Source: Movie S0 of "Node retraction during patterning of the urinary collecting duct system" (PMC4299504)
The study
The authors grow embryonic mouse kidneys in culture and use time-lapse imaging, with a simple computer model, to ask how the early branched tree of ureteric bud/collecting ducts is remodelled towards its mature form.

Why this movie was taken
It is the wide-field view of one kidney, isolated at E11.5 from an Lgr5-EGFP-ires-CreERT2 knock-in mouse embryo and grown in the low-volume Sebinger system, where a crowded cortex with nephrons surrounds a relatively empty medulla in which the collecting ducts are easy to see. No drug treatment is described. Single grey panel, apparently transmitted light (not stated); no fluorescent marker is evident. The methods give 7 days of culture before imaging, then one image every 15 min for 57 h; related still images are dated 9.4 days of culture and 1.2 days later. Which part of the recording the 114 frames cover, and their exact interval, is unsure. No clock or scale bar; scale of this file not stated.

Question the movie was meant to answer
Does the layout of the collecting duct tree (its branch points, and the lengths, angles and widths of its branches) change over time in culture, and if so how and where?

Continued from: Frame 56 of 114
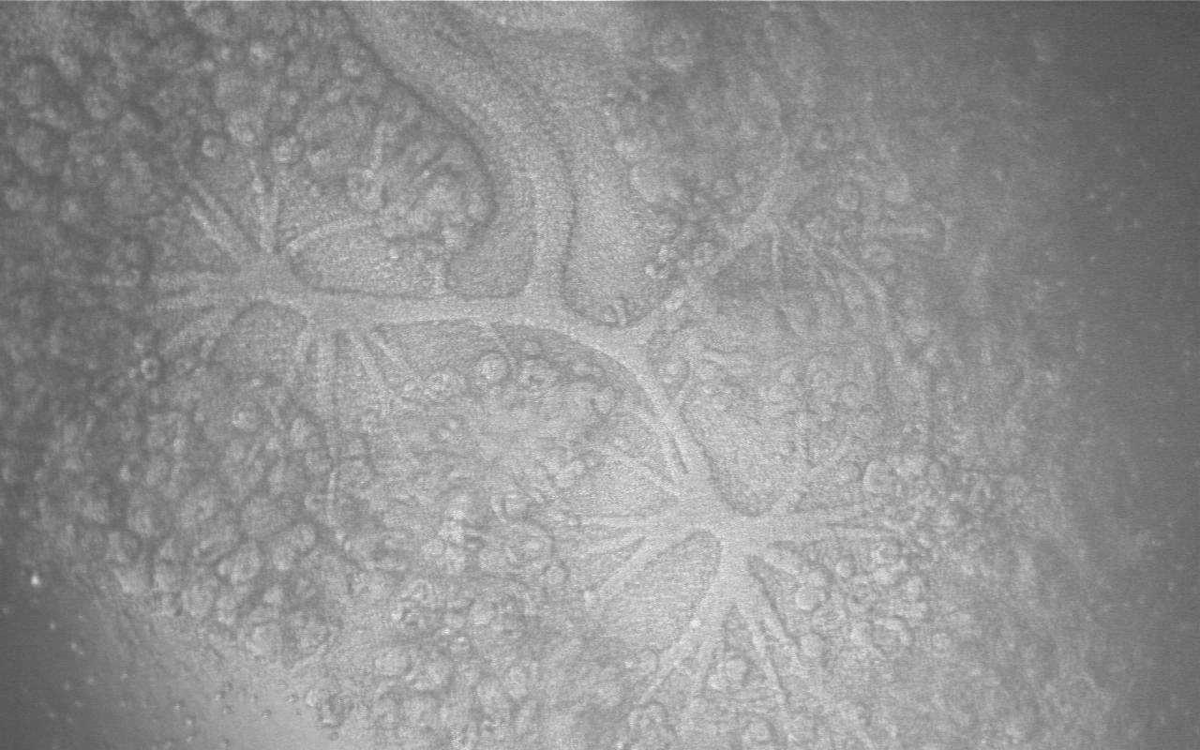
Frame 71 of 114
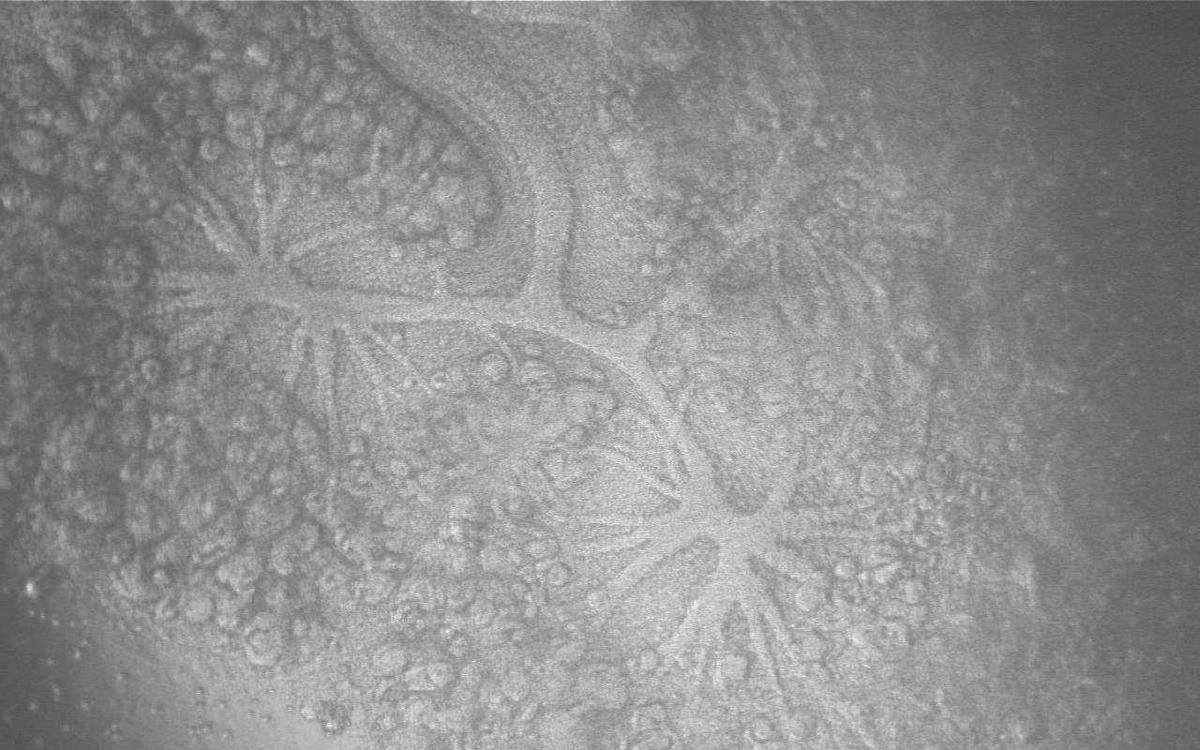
The lower hub continues to enlarge over these 15 frames, probably several hours, as stroma between its ducts gives way to epithelium. The pocket between its two outward ducts, on the side facing the nearer hub, narrows by about a fifth, and its closed end moves outward as the hub's edge advances. The hub and its thick outgoing duct are also a little wider. Duct roots being absorbed into a shared chamber would do this, as cells rearrange around the fork; inflation of the lumen could contribute. The roots stay in the same order and none is lost.

The nearer hub is remodelling too. On its ureter side, the divided duct's fork lies closer to the hub, so its two branches now leave after only a short stem. On the opposite side, the paired ducts are separated by stroma closer to the hub than before, and the rounded stromal pocket beside them has narrowed. Focus softens part of that pocket's edge, so the fork positions are the firmer evidence.

In the cortex beyond the lower hub, a paired set of rounded nephron bodies stays put while a narrow boundary beside them gradually becomes clearer. It may be a tubule wall or tissue fold, but the neighbouring nephrons are not displaced by it.

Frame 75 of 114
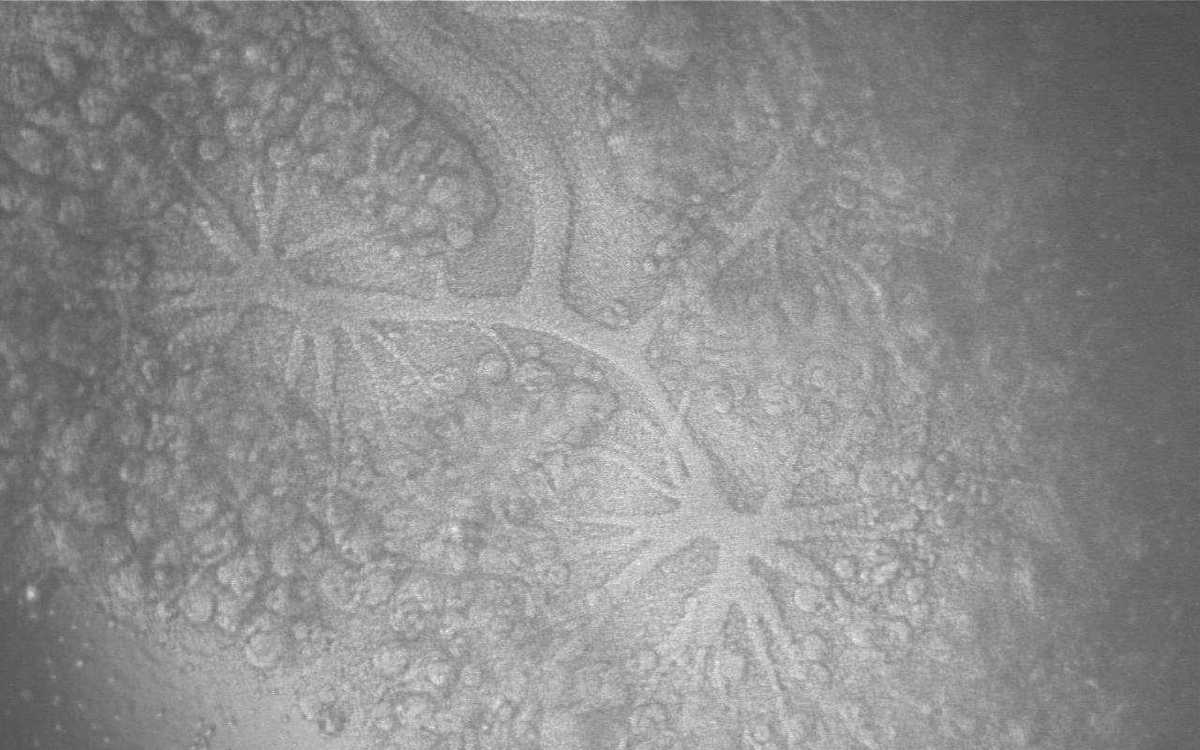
The enlarged lower hub keeps its new shape over these four steps, probably about an hour or two, so the widening is a lasting change in the epithelium and not a passing blur. The stromal pocket between two outward ducts facing the nearer hub stays open but does not regain its earlier width; if anything it narrows slightly more. The thick duct leaving the hub holds its width. Slow absorption of duct roots into the hub would look like this over so short a time.

At the nearer hub, the rounded lower stromal pocket regains a crisp closed end, and the small fan beside the trunk sharpens with it. Its blurring was therefore a change of focus, but the pocket remains narrower than it was earlier, and the paired ducts beside it still separate close to the hub.

The ureteric trunk also shows a clearer line along its length, probably the boundary between its epithelium and the surrounding mesenchyme. Its course is unchanged, so I would not read this as new differentiation. Nearby nephrons keep their places despite softer outlines.

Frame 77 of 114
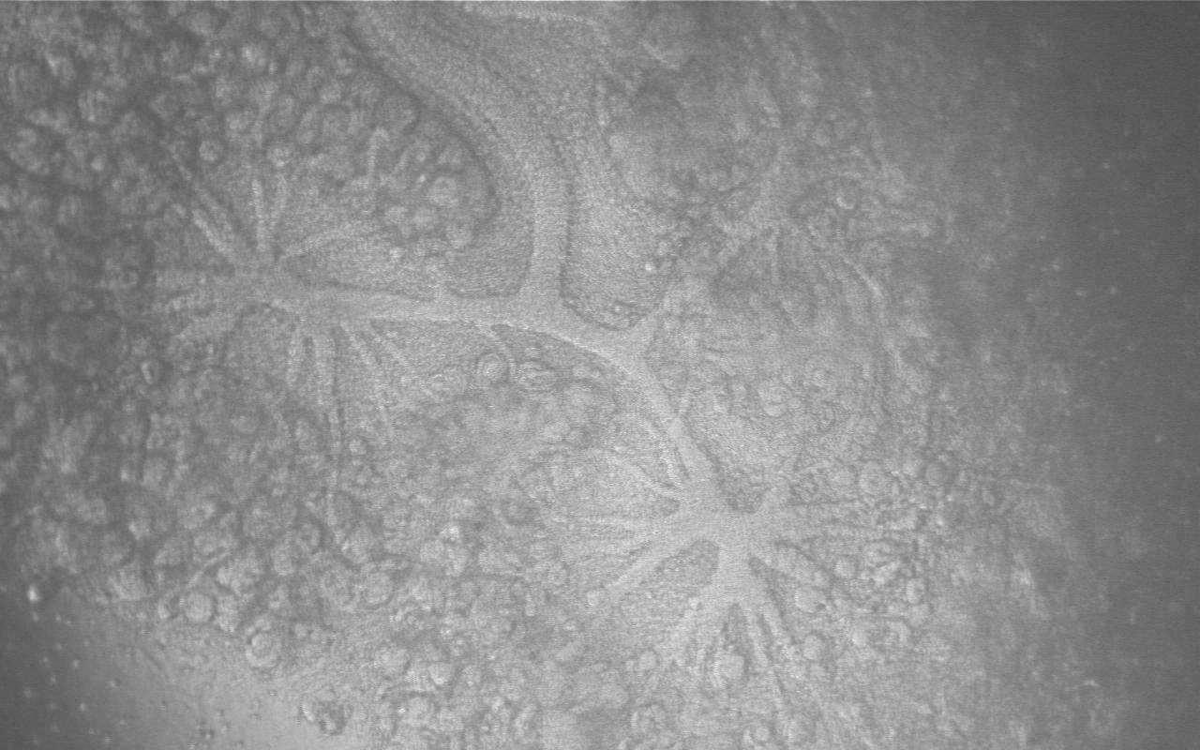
The collecting duct tree changes little over these two steps, which probably cover an hour or less. The stromal pocket between the outward ducts of the lower hub stays open but as narrow as it had become, so the hub holds the epithelium it has gained.

The small fan beside the trunk offers another check: its outermost duct, or tubule, curves along the cortical edge and keeps its bend while finer parallel lines beside it become easier to follow. A duct being pulled straight, or drawn toward its neighbours, should change that curve or spacing. Meanwhile the far ends of slender ducts at the nearer hub soften without their roots moving. Different depths of the organ are probably passing through focus, so neither change shows growth or retraction. The organ margin beyond the fan is too diffuse to tell whether the cortex is spreading.

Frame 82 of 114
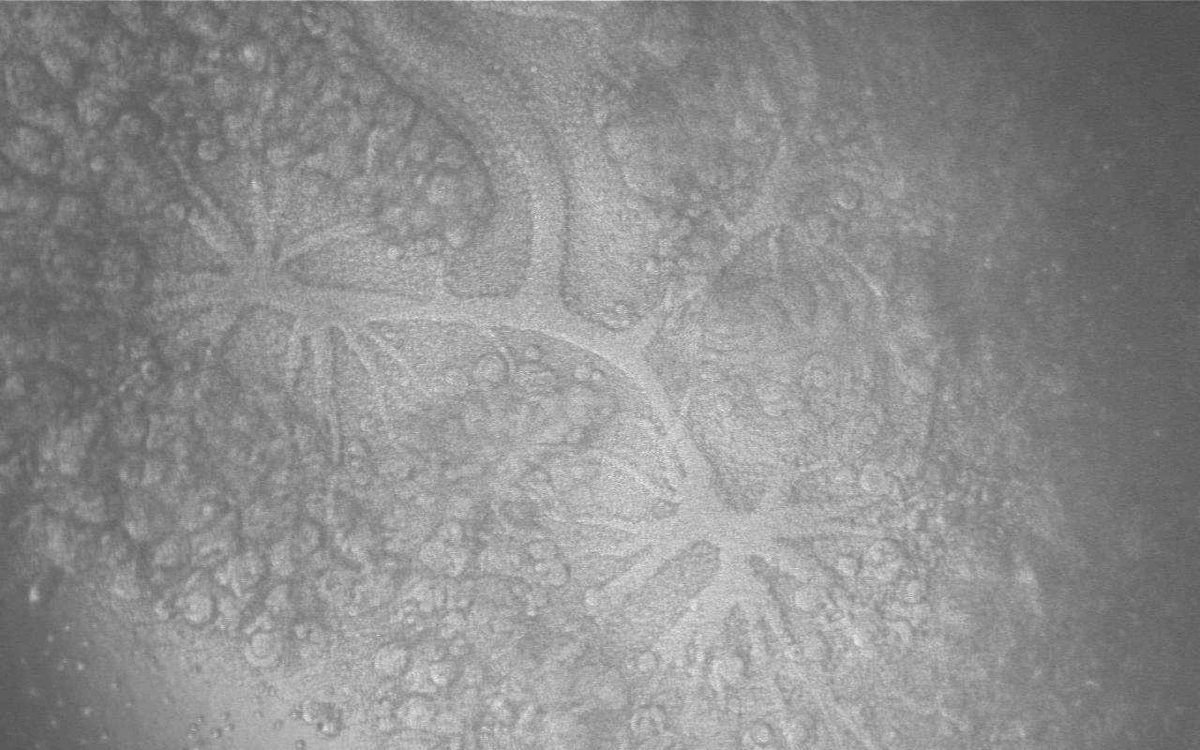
The collecting duct tree shows no further resolvable remodelling over these five steps, probably an hour or two. At the nearer hub, the wedge of stroma between the main arm and the slender duct above it keeps its closed end, and the ducts on the other side keep separate roots. The lower hub's stromal pockets also stay open and keep their present size, so epithelial cells are not visibly being drawn into a wider chamber at either hub during this interval.

The small fan beside the trunk is more informative about anatomy: its stem can be followed back toward the bend of the lower main arm, so the fan probably drains there. It was already faintly traceable and its ducts keep their courses, so better focus explains this rather than a new connection.

In the nephron cluster between the arms, a ring-like body and the coiled profile beside it both keep their places at the end of a slim side duct. These nephrons probably stay anchored around that duct while deeper bodies fade in and out of focus.

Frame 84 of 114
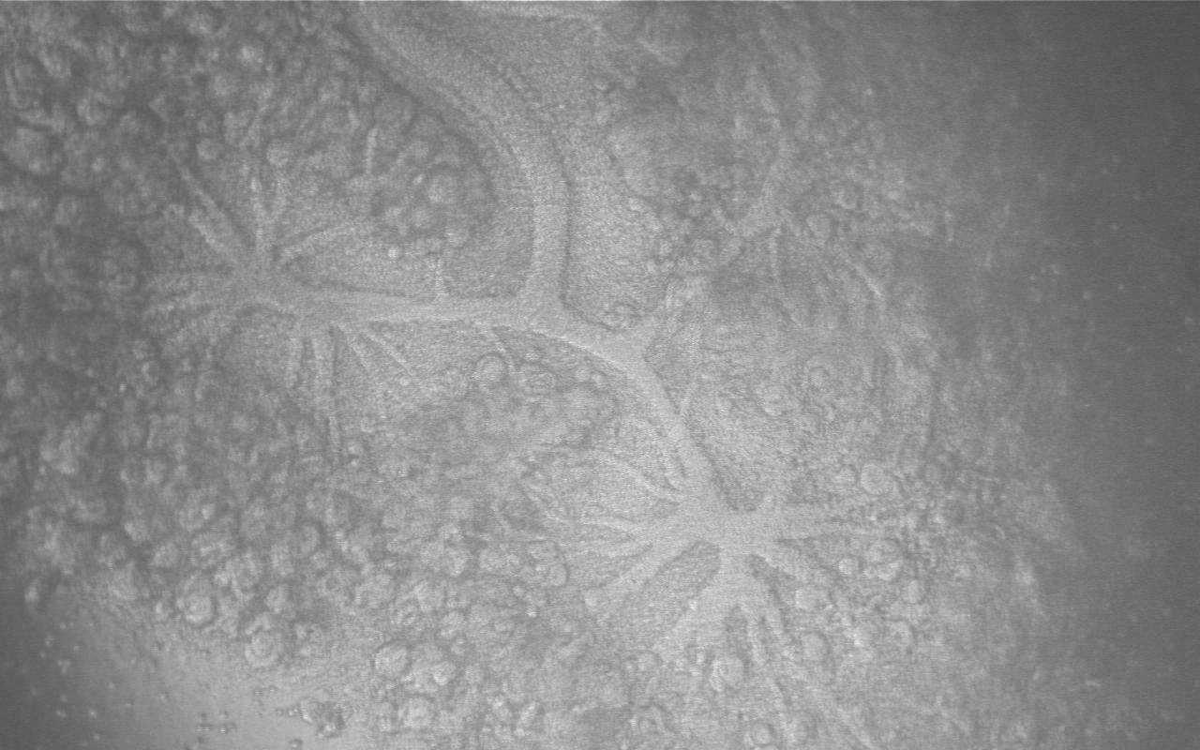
The collecting duct tree again shows no resolvable remodelling over these two steps, which probably cover well under an hour. The ureteric trunk enters its fork at the same angle and with about the same width, and the ducts of both large hubs keep separate roots. Nothing suggests that epithelial cells are moving a branch point or that fluid is distending the lumens.

The largest apparent change lies in the cortex beyond the small fan, where nephron outlines and the curved duct or tubule soften. That tubule keeps its bend and place, and the tissue around it fades as well, so loss of focus explains this better than retraction or thinning of the organ edge. A slender process beside the lower main arm becomes slightly easier to follow, but it was already faintly present, so it is not evidence of a new side branch.

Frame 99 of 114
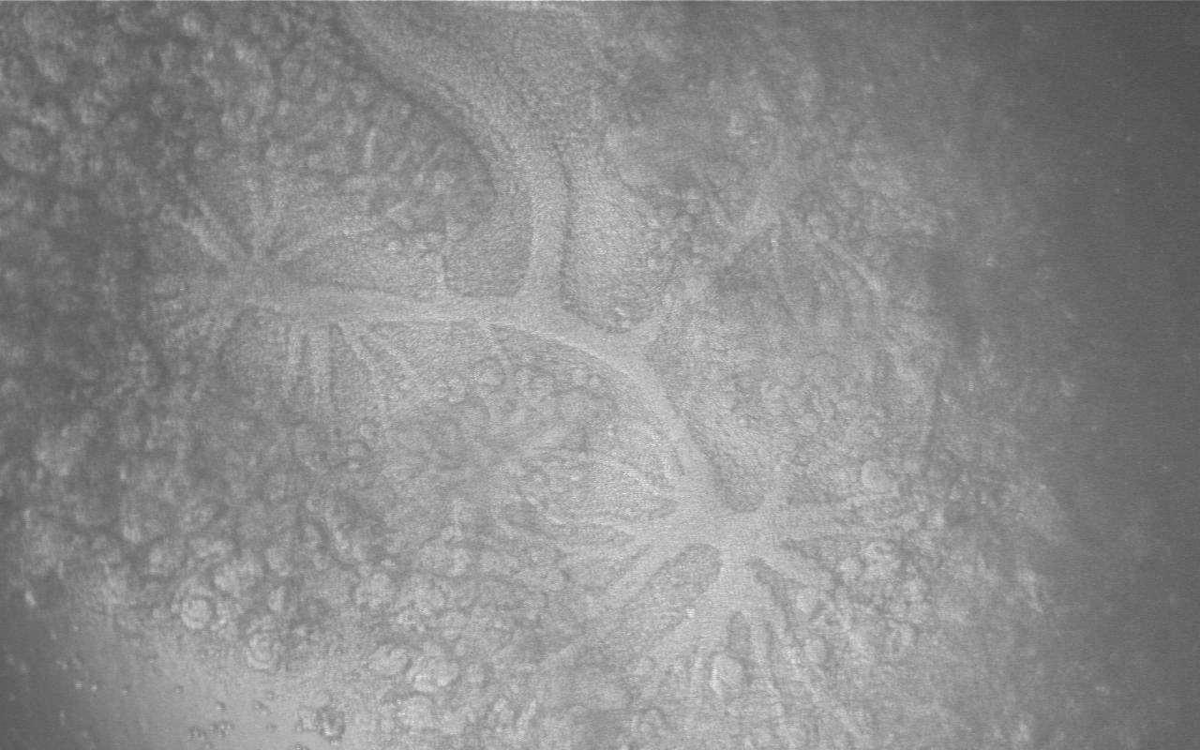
The lower hub goes on enlarging slowly over these 15 frames, probably several hours, while the tree keeps its connections. The hub and the thick duct leaving it beyond the large stromal bay both gain roughly a tenth in width, so these central ducts become stouter relative to the thin ones they collect. The stromal pocket between the two outward ducts keeps its reduced width, while its closed end is pushed slightly outward by the growing hub. Cells may still be entering from the duct roots, or fluid may be distending the lumen; the outlines cannot separate these. The image is softer, but blur alone would not spread these walls apart.

The slit between the lower main arm and its parallel side duct shortens a little more, and the fork on the nearer hub's ureter side stays close to the hub with a short stem.

Between the two main arms, the ring-like nephron and the coiled body beside it remain at the end of the side duct, though their outlines fade with those around them. Beyond the nearer hub, large rounded nephrons at the cortical margin hold their places while deeper neighbours soften. Local tubule reshaping does not visibly drag the ducts or push the margin outward.

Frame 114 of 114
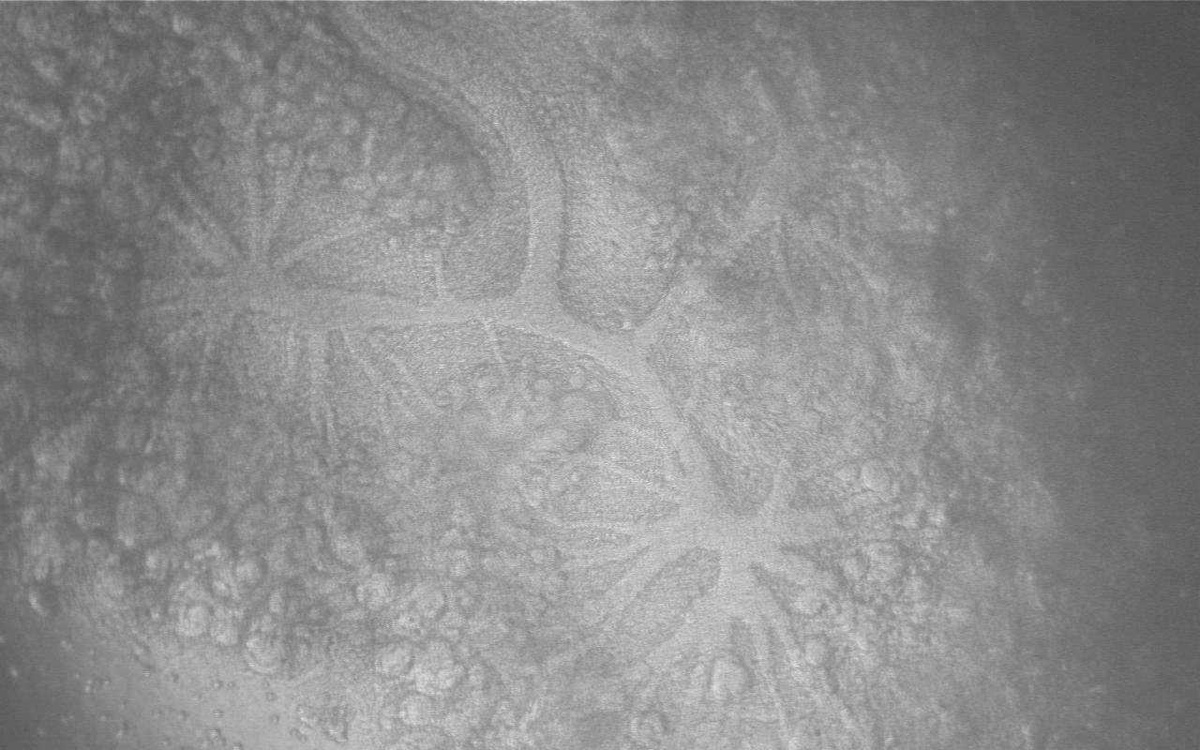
The collecting duct tree ends the recording with broad hubs and short stems. Over these last 15 frames, probably several hours, the remaining changes are slight: the lower hub's edge creeps farther into the stromal pocket between its outward ducts, and the slit beside the lower main arm shortens a little but can still be seen. The thick duct leaving the hub and the pocket's width hold steady. Retraction of forks into the hubs may be slowing, or may simply be hard to follow as the organ goes out of focus.

The two slim side ducts between the ureteric trunk and the nearer hub become easier to follow, yet their roots keep their distance from the trunk and from each other. This stretch of the main arm is not measurably shortening, so the remodelling is concentrated at hubs and their close forks. The small fan fades while these ducts sharpen, which fits a focus change better than regression or growth.

At the cortical margin beyond the nearer hub, outlined nephrons stay closely packed in place, perhaps pressed together by tubule expansion. In the cluster between the arms, rounded bodies remain around the end of the side duct, so their softer outlines do not mean that nephrons were lost.

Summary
The ureteric trunk feeds a continuous epithelial tree whose ducts converge on hubs in the sparse medulla and run outward among crowded cortical nephrons. Over 114 frames (about 28 h at 15 min per frame, or 57 h at 30 min; interval unsure), this tree remodels slowly while keeping its main connections. Several forks draw back toward their hubs or the trunk, stroma between duct roots is lost, and the ducts on the trunk side of those forks widen.

Little moves until about frame 28. Small fork shifts follow by frame 43, the lower hub broadens most between about frames 43 and 77, and it then enlarges slowly to the end. Epithelial cells from duct roots were probably incorporated into the hubs, though the movie cannot track cells. Nephrons also changed outline, but shifting focus prevents a firm account of their growth.

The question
Yes, the layout changes, mainly at the hubs. At the nearer hub, a fork on the ureter side retracts until its stem is roughly a quarter shorter, and a pair of ducts on the other side comes to separate nearer the hub. The rounded stromal pocket there narrows by about a quarter but remains traceable. At the lower hub, the pocket between two outward ducts narrows by more than a third, with a smaller angle between them. The thick duct from this hub to its outermost fork widens by about 40%, the hub and another outgoing duct by about half, and the lower main arm by roughly a third. The nearer arm widens less evenly, and the trunk just above its fork keeps its width. Blur alone does not produce changes of this size. This fits branch points drawing back into shared chambers, much as fusion of early branches has been proposed to help expand the human renal pelvis (PMC6128595). Missing scale and softening focus prevent reliable distal lengths and a count of completed mergers.

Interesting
1. The hubs and lower arm widen, while the trunk near its fork does not. Cells may enter from retracting forks, or fluid may distend the lumens. I am sure of the widening, not its cause. Mosaic membrane labelling and lumen imaging would separate these; inhibiting myosin would test whether contraction is needed.

2. Two slim side ducts between the trunk and nearer hub keep their roots in frames 1–114, although forks at the hubs retract. Remodelling may depend on local tension, matrix or duct type. I am moderately sure. Tracking labelled cells, staining laminin and laser-cutting ducts could test this.

3. A narrow slit between the lower main arm and a parallel side duct shortens to less than half its length, closing from both ends, and is still faintly visible at the end. Its hub end moves a little toward the trunk, as a retracting fork would; the larger shift is at the other end, where the side duct bends away. The two ducts may be zipping together, or the bend may be moving. I am fairly sure of the shortening, not of fusion. Confocal stacks of E-cadherin and laminin over time would show whether two epithelial walls and their basement membranes disappear.

